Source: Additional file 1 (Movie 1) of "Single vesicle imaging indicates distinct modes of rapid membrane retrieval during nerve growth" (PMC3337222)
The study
The authors briefly label the surface membrane of single growth cones, the motile tips of growing axons, and use fast confocal imaging to study where and when membrane is taken back into the cell during axon growth. The cells are cultured Xenopus laevis embryonic spinal neurons on uncoated glass.

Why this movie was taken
It is part of the basic description of the labelling assay in untreated growth cones. Three examples are shown side by side in greyscale; the middle panel is black in the last frame. Which panels match the paper's two still examples is not stated. The signal is FM 5-95, a lipophilic dye that fluoresces when bound to membrane; it leaves the surface quickly, but dye trapped in internalised membrane stays. A pipette 100 µm in front of the leading edge (top arrow in the first frame) delivers a short pulse, with labelling evident at 00:00. Single confocal sections, 1 frame per second, clock from -00:01 to 00:27 (min:s). Scale bar 5 µm, for all panels.

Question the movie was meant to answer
After the surface is labelled, where in the growth cone does dye remain or appear, when, and in what pattern?

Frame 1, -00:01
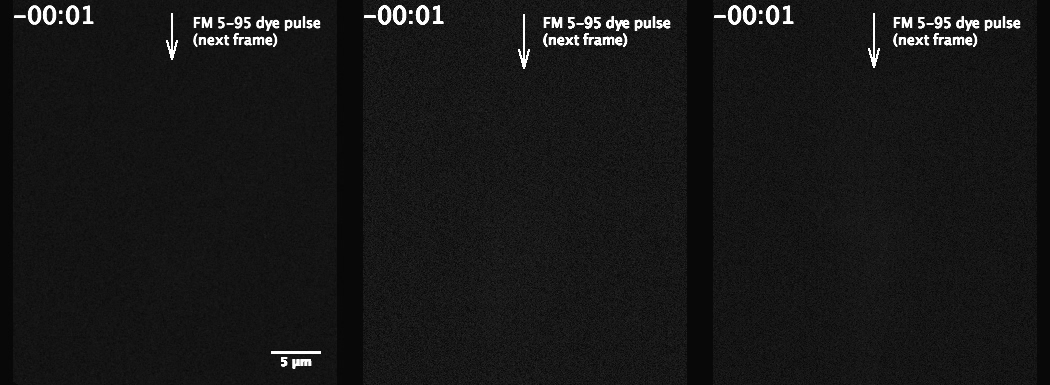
Each panel holds the growth cone of a Xenopus spinal axon, the motile tip that pulls on the substrate and adds membrane as the axon lengthens. From other work, a growth cone has a thin, actin-rich periphery of lamellipodia and filopodia, where actin flows rearward, and a thicker central domain where microtubules deliver organelles and vesicles from the axon. Exocytosis adds surface, while endocytosis takes membrane and receptors back in through small coated vesicles or larger, actin-driven compartments. The balance between them, and where each occurs, helps set growth and turning.

The experiment will catch the uptake side. FM 5-95 should insert into the outer leaflet without crossing it, so surface dye can leave again, whereas dye on membrane that has pinched off is trapped. Dye that persists after the surface clears will therefore suggest retrieval, though folds still open to the medium could also hold it for a while.

Right now the growth cones are unlabelled: all three panels are almost uniformly dark, with no clear cell outline or puncta even in the close-up. The cells thus contribute little fluorescence of their own at this setting, so later signal can be attributed largely to the dye. The darkness says nothing about whether endocytosis is already under way, which it probably is.

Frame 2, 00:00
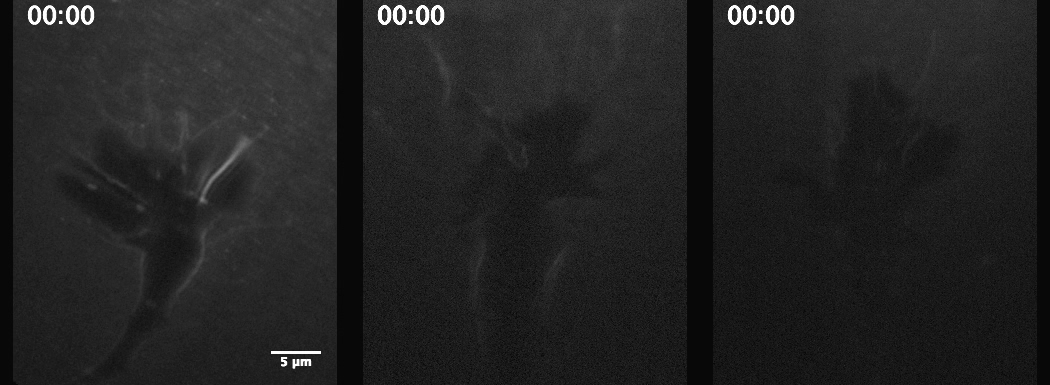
The dye pulse has reached the growth cones and is inserting into the membrane it meets first, at their exposed edges. Each growth cone still stands out as a dark silhouette against faintly fluorescent surroundings, probably dye in the medium and on the glass, and only its rim has begun to label. The section probably lies close to the glass, so the darkness shows cytoplasm without dye and an underside that dye has not yet reached. At 00:00 the signal therefore mostly shows surface rather than uptake.

Label is strongest where membrane stands edge-on or doubled within the optical section: along the axon margins in the left and middle panels, on fine filopodium-like processes, and on a bright, curved ridge several micrometres long in the left growth cone. That ridge runs from near the central domain out through one lobe, so it is probably a membrane fold, ruffle or filopodium, possibly still open to the medium. A few small spots, including one at its inner end, could be very early uptake or just folded surface. What survives as surface dye leaves will help separate these.

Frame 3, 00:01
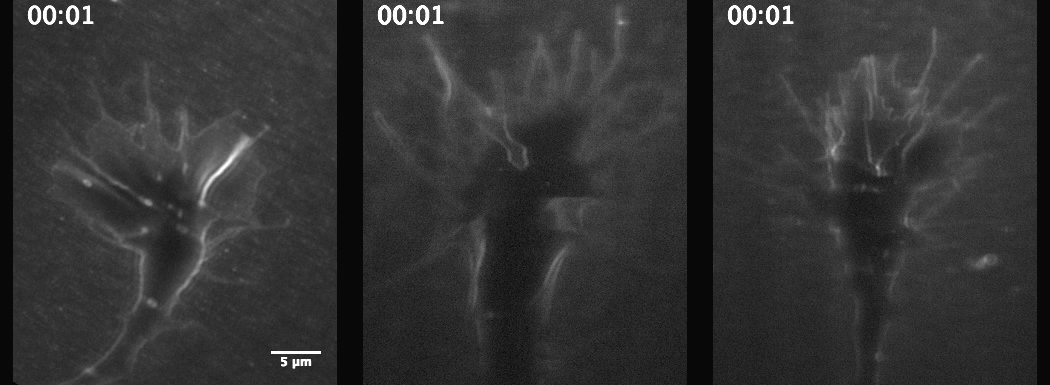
The dye is now loading the whole exposed surface, and the growth cones' architecture emerges: filopodia fan out ahead of and beside each one, and faint lamellipodial membrane fills the gaps on the left. Actin retrograde flow, typically well under 0.2 µm per second in growth cones, could hardly build these structures in one second, so the dye is mostly revealing existing membrane.

The left growth cone's ridge is not unique: in the right one, several long, wavy lines run inward from the periphery toward the central domain, some ending in bright foci. These are probably ruffles, folds or the inward continuations of filopodia, where membrane is doubled or crowded.

Small spots also lie near the central domain's front in the left and right growth cones, and a paired body about 1 µm across sits in the left axon neck. Labelled within a second, they are more likely pits, vacuoles or folds open to the medium than finished endosomes. The labelling front has moved inward from the edges and already reaches the left axon shaft, while the central domains are still the darkest parts, as expected if dye works its way along or beneath the adherent membrane.

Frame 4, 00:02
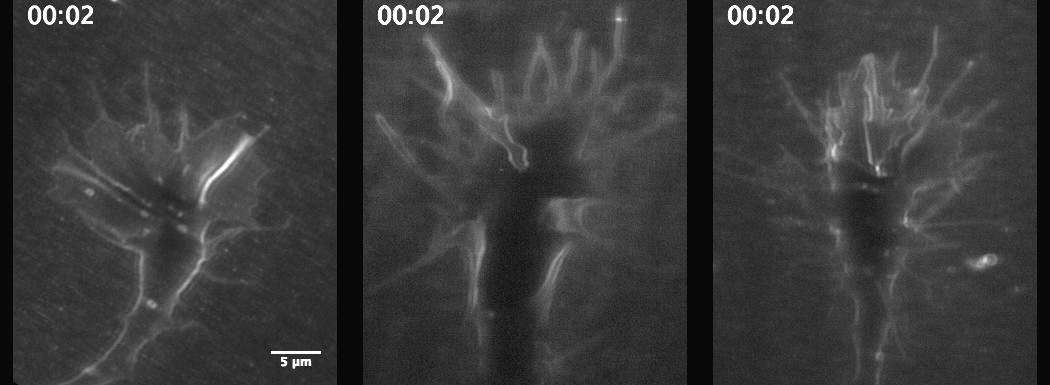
The plasma membrane is still taking up dye, most clearly in the middle growth cone, where the leading filopodia and the membrane beside the axon neck have brightened without obvious change in shape. This supports continued labelling of existing structures rather than new protrusion.

In that growth cone, two membrane edges run inward from the periphery and join in a rounded end about 2 µm wide within the central domain. The space between them is paler than the surrounding cytoplasm, so this is probably a deep infolding or groove holding dyed medium, or a process folded over the cell, rather than a sealed compartment. In the right growth cone, a line ending in a bright focus at the central domain's front has also strengthened.

A few puncta persist, including a tiny stationary one beside the infolding, but the surface is still labelled, so they cannot yet be called endocytosed. The left growth cone's axon shaft and most of its central domain now match or exceed the dyed glass around them, whereas the centres of the other two remain dark. Filling from the edges inward suggests dye spreading along or beneath the adherent membrane rather than uptake everywhere at once.

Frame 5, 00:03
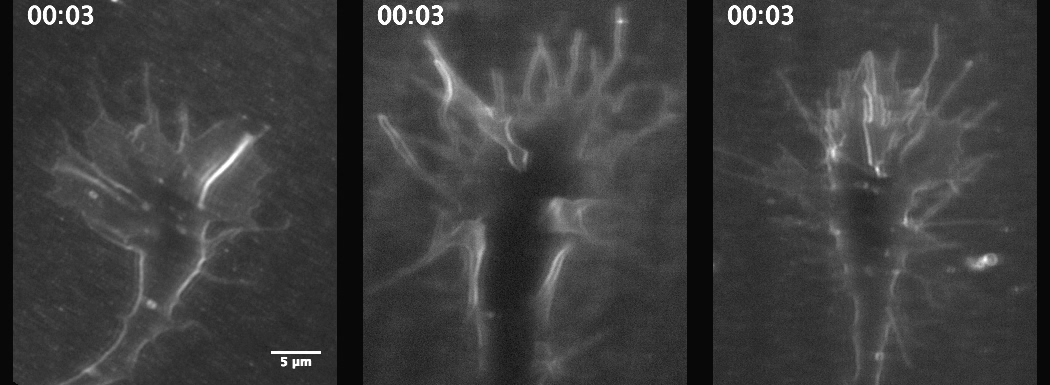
The middle and right growth cones are still gaining surface label, while the left one has levelled off. In the middle one, the side filopodia, the membrane flanking the axon neck and the walls of the infolding have brightened on largely unchanged outlines. On the left, lamellipodial label has stopped rising, and the spots nearest the central domain look fainter mainly because the membrane around them is still filling in; the long ridge stays bright. The pulse probably reached and left the cells at slightly different times, so surface washout need not be synchronous.

The infolding's rounded end has changed contour only slightly and still joins the peripheral membrane, which favours an open groove or fold over a sealed compartment. The tiny punctum beside it has nearly vanished, so it may have lost dye as open surface membrane would, or left the thin optical section; it is weak evidence for uptake. In the right growth cone, the line and its inner bright focus persist. Its central domain has brightened almost to the level of the glass, whereas the thick axon core of the middle one stays dark, as expected if the thickest or most tightly covered parts are labelled last.

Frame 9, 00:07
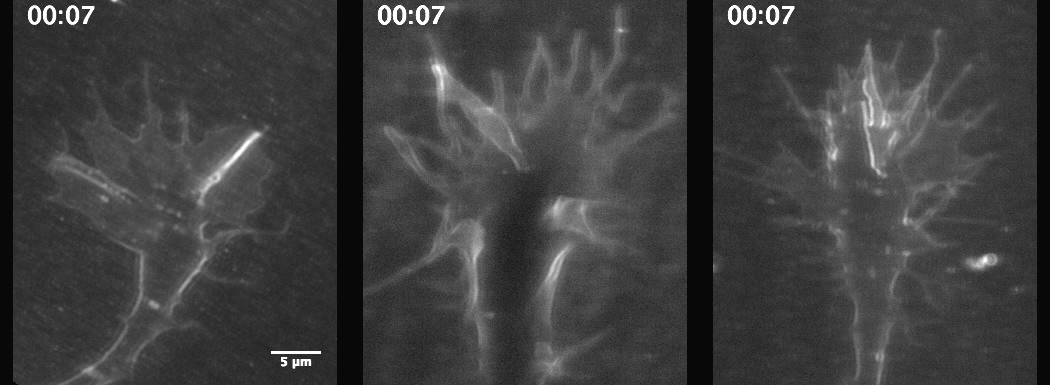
The growth cones are now remodelling the labelled folds while surface dye is still present. In the middle one the long fold draws in at both ends. Its rounded inner end narrows to a pointed tip as its walls converge, and its bright outer part withdraws about 1.8 µm along a filopodium since 00:03, leaving only a faint shaft. At roughly 0.45 µm per second this outpaces actin flow, which was about 4.5 µm per minute in other cultured neurons (PMC10875621), so the doubled membrane probably slides or collapses inward rather than being carried by actin alone. No compartment visibly detaches, so this is not yet uptake.

In the left growth cone, a small ring-like body between two peripheral lines moves about 1.3 µm toward the central domain. This is also faster than typical flow, so it could be motor-carried, but it was labelled from the first second and may equally be a travelling fold or open pit. A small loop appears along the inner part of the persistent ridge, perhaps membrane ballooning from it.

The right growth cone's central domain is now brighter than the glass, completing the inward spread of surface label; the middle axon's core is only slowly filling.

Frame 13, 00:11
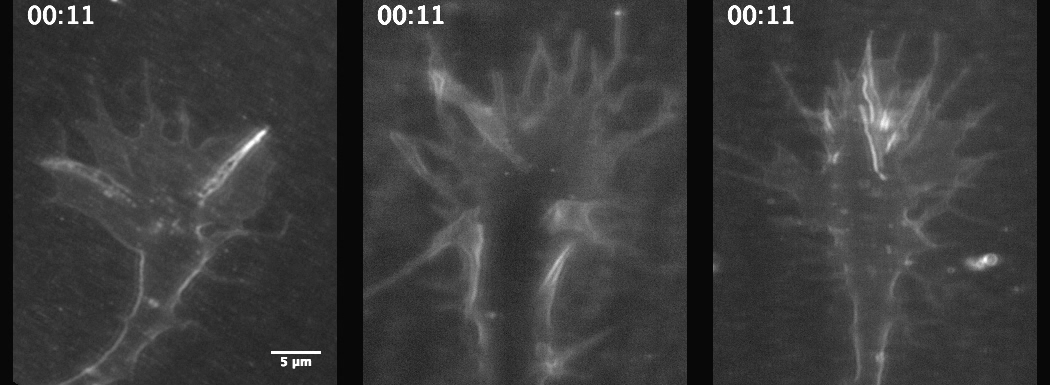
Surface dye is now leaving all three growth cones, with lamellipodial label above the glass about 15–30% below its peak, so the persistent signal begins to mean more. In the middle one, the infolding's walls and filopodial edges dim and blur while its pointed end stays in place, as expected of membrane still open to the medium, though some focus drift could contribute. Against that fading, a tiny punctum beside the infolding's tip persists and a second appears a few micrometres away by 00:10. Both are good candidates for small endocytic vesicles at the central domain's front, either newly formed or moved into the section.

In the left growth cone, the single loop on the persistent ridge becomes a chain of dark-centred loops along its inner half, while the outer half stays solid and bright and its outer end keeps advancing with the lobe, almost 2 µm since 00:01. The ridge is probably a ruffle or fold separating into fluid-filled compartments, as in macropinocytosis, but the loops remain attached, so sealing is unproven. Spots also gather in its central domain near the axon neck, perhaps carried rearward.

In the right growth cone, a focus brightens beside the long folds, probably crowded membrane.

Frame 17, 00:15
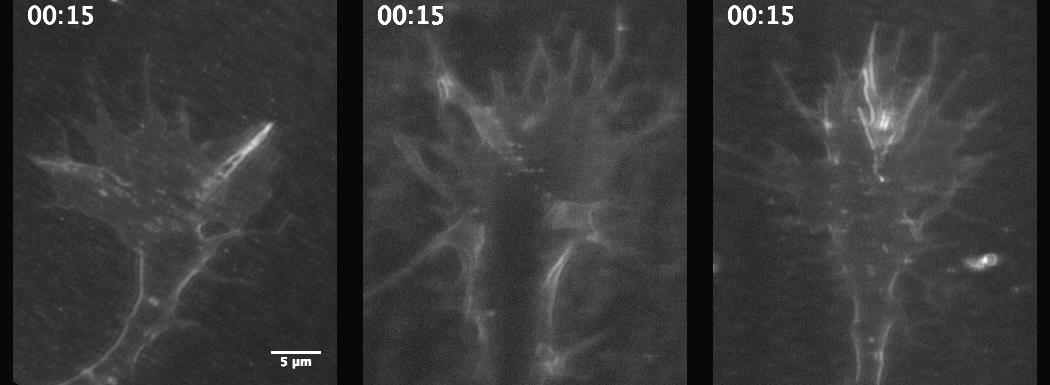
Membrane at the inner ends of the folds is now breaking into small, separate bodies, the clearest sign of uptake so far. In the middle growth cone, the infolding's continuous tip gives way to about eight puncta, which accumulate from 00:12 within a 3–4 µm patch at the front of the central domain. Most sharpen in place, while one beyond the tip slides about 1 µm back toward the fold. Because they stand out as the fold's walls fade, their dye is probably trapped in vesicles pinched from the fold. Beading of a collapsing, still-open tubule remains possible.

The right growth cone does something similar: the inner part of its long line becomes a faint, beaded strand while the focus at its end brightens, as if membrane were gathering there. In the left one, spots form rows continuing the peripheral folds toward the central domain, and the innermost 2 µm or so of the ridge has itself broken into spots, with loops following just outside.

All three thus favour the peripheral–central boundary. In Aplysia growth cones, myosin II helps sever filopodial actin bundles in this transition zone (PMC3281045); such contraction might also help sever folds, though nothing here reports it.

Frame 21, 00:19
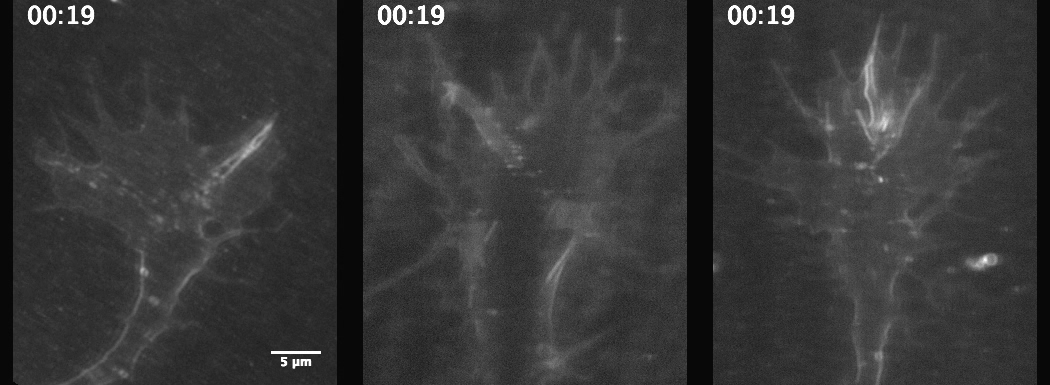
The growth cones are converting more folded membrane into separate bodies. In the right one, the beaded strand between the long folds and their inner focus thins to a barely visible thread, while the focus brightens further to 00:17 and stays in place. Beside the strand, a new body over 1 µm long lights up within a second at 00:18, at the end of a fine branch seen at 00:17. Membrane is probably draining from the strand into compact bodies, but the focus is not yet clearly detached.

The left growth cone's side fold, partly continuous at 00:15, becomes a row of puncta, and the ridge's loops shift outward as its inner end turns to small spots. At its axon neck, a paired, vacuole-like body appears at 00:16–00:17 and becomes more than twice as bright as the axon margin it sits on. It may be a vacuole forming from that membrane, or one entering the section.

In the middle one, puncta become denser at the fold's inner end, and by 00:18 a short strand beyond the tip is separated from it by a darker gap. Beside the axon neck, a spot appearing at 00:17 lengthens into a 2–2.5 µm rod by 00:19. At about 1 µm per second, this is probably a motor-drawn tubule, or a fold entering focus.

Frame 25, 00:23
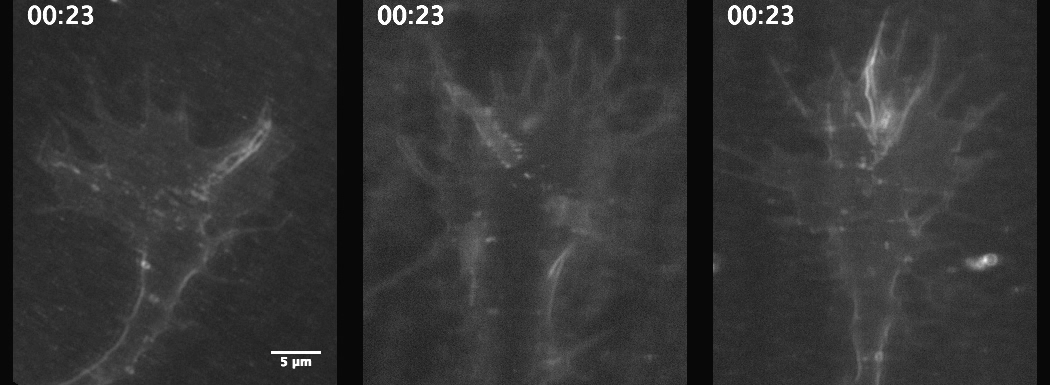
The middle growth cone now holds membrane bodies that behave independently of the fold, strengthening the case for uptake. The short strand left beyond the fold's beaded end, now across clearly dark cytoplasm, condenses by 00:22 into a brighter, elongated body that changes orientation within a second while staying within about 1 µm. This fits a free, tethered or briefly paused vesicle or short tubule. The puncta on the fold's end barely move, so they may still be attached.

Beside the axon neck, the rod shortens from about 2.4 µm to a 1 µm spot near its rear end. A tubule retracting or rounding up is likely, though tilting out of the section could look similar.

In the left growth cone, the ridge's outer part dims and opens into paired edges with small loops, so the separation is spreading outward. The paired body at the axon neck stays bright and starts to drift toward the growth cone, as a mobile vacuole might.

In the right one, a gap opens in the thread to the inner focus by 00:22, as expected of scission, but the focus fades at the same time; both could have left the section. The body beside the strand keeps its dye.

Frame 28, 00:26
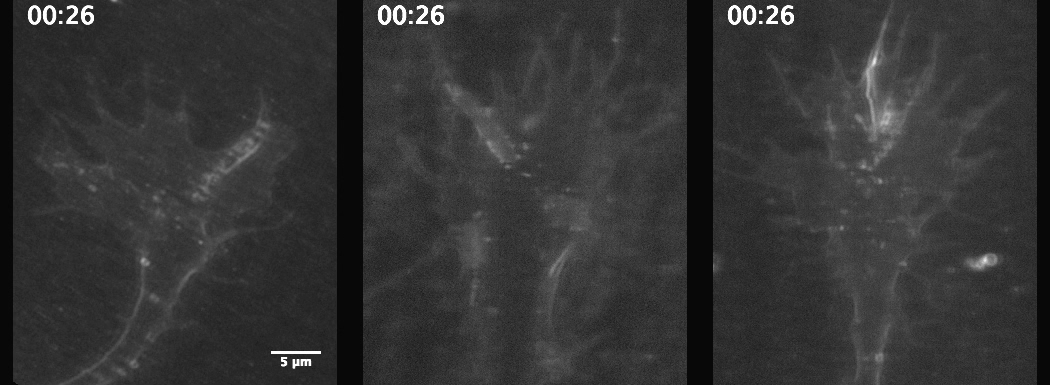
The left growth cone is dividing the outer half of its ridge, so segmentation has now spread from the central-domain end almost to the periphery. The paired edges seen until 00:24 become, by 00:25, a ladder of bars and small loops roughly 1 µm apart. The bars form at knots already visible along the edges at 00:23 and keep their places, so constriction probably deepens at fixed sites, as in pearling of a tubule or flattened fold or local squeezing by actin and membrane-bending proteins. A continuous strand still runs along one side, so these segments are not yet proven to be sealed.

In the middle growth cone, closely spaced puncta on the fold's flank rearrange, leaving a brighter spot separated from the fold by a dark gap, which fits detachment. The elongated body beyond the tip stays in place, tilting only slightly, which favours tethering over motor transport.

In the right growth cone, a side branch of the folds shrinks to an isolated spot about 1 µm long, while the long outer fold remains continuous. The inner focus brightens again without its thread. Lost dye could not return this way, so it had probably left and re-entered the section, and the lasting gap now favours detachment. Together, the three growth cones support bulk retrieval from folds, beginning near the peripheral–central boundary.

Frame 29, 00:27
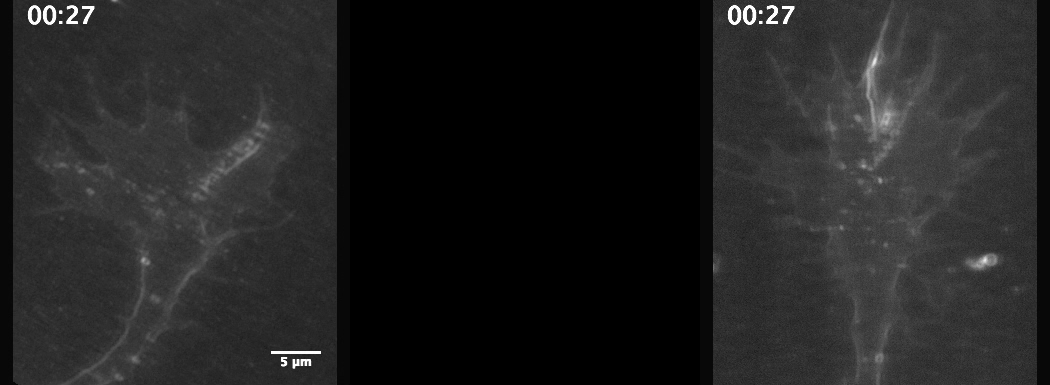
The two growth cones still recorded change little in this last second, so the segmentation seen at 00:26 is more than a momentary flicker. In the left one, the outer ridge keeps its ladder of bars and small loops, now slightly more regular, with a strand still running along one side. Its membrane is probably constricted at repeated sites but not yet fully severed.

In the right one, the inner focus is brighter still and remains separated from the folds by a dark gap, while the long outer fold stays bright and unbroken, so breakup there still lags toward the periphery. The middle panel is blank because its recording has ended, not because that growth cone lost dye.

Across the movie, dye persists mainly in folds and in puncta near the peripheral–central boundary, with a few bodies at the axon neck, as lamellipodial label falls to about 40–60% of its peak. A paired body in the left axon neck that was labelled from the first seconds fades in step with the surface, so it is probably still open, whereas the bodies that appeared at 00:17–00:18 keep most of their dye. This favours retrieval of folded membrane within tens of seconds, but without a longer washout or a test of sealing, some segments may still be open to the medium.

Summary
A growth cone balances membrane added by exocytosis against membrane retrieved by endocytosis. Here FM 5-95 reports exposed membrane first, and possible uptake only as surface dye leaves. The growth cones were dark at -00:01. From 00:00 the dye outlined filopodia, lamellipodial membrane, axon margins and long radial folds, then spread inward over the central domains, matching the glass by about 00:02 on the left and 00:04–00:05 in the other two; the thick middle axon core filled last. Surface label peaked at 00:02–00:05 and then fell. Between 00:03 and 00:07 the middle growth cone's fold tapered at its inner end while its outer part withdrew about 1.8 µm from a filopodium. By 00:11 loops had formed along the inner half of the left growth cone's ridge.

From 00:12 to 00:19 the inner ends of folds gave way to puncta in all three growth cones, near the boundary between periphery and central domain. Segmentation then spread outward along the left ridge, which became a ladder by 00:25. New bodies appeared at the left axon neck (00:17) and beside the right strand (00:18), and the right inner focus lost its connecting thread by 00:22. Folding, constriction and scission, probably helped by actin and membrane-bending proteins, would explain this sequence, but neither sealing nor the machinery is shown directly.

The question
Dye remains mainly in a few radial folds and appears as puncta at their inner ends, at the front of the central domain, rather than evenly over the surface. The puncta are clustered or lie in rows continuing the folds; fewer occur farther back and beside the axon neck. Candidate puncta appear by 00:10–00:11, become numerous at 00:12–00:19, and many persist to the end of each recording. Filopodia and lamellipodia fade but stay faintly labelled.

The movie answers partly: place and pattern are fairly clear (00:11, 00:15, 00:19, 00:27), but internalisation is not proven. About 40–60% of the peak lamellipodial label remains at the end, single sections miss connections, and the middle recording ends at 00:26. In a companion movie of this study, dextran stays in similar elongated bodies and puncta after washing, which makes sealing plausible here.

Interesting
1. The left ridge segments from its inner end outward while its outer end advances about 3 µm with the lobe (00:01–00:17), passing through loops to a ladder with roughly 1 µm spacing. Bars form at knots visible two seconds earlier. This could be pearling or repeated constriction of a fold. I am confident of the sequence, but not of the mechanism. Faster volumetric imaging with actin and dynamin markers, with and without acute inhibition, would test it.

2. Folds in all three growth cones break up first near the peripheral–central boundary, so actin-bundle disassembly or actomyosin contraction there may promote retrieval. Myosin II helps sever actin bundles at this boundary in Aplysia growth cones (PMC3281045). I am moderately sure of the location, but the link to actomyosin is a guess. Imaging actin and myosin II with the dye, then inhibiting myosin II or Arp2/3, would show whether breakup moves or stops.

3. Beside the middle growth cone's axon neck, a spot lengthens into a rod (00:17–00:19) and shortens by 00:23. It may be a motor-drawn tubule, but my confidence is low because a structure tilting through the section could look the same. Volumetric imaging with microtubule labelling and nocodazole would help decide.

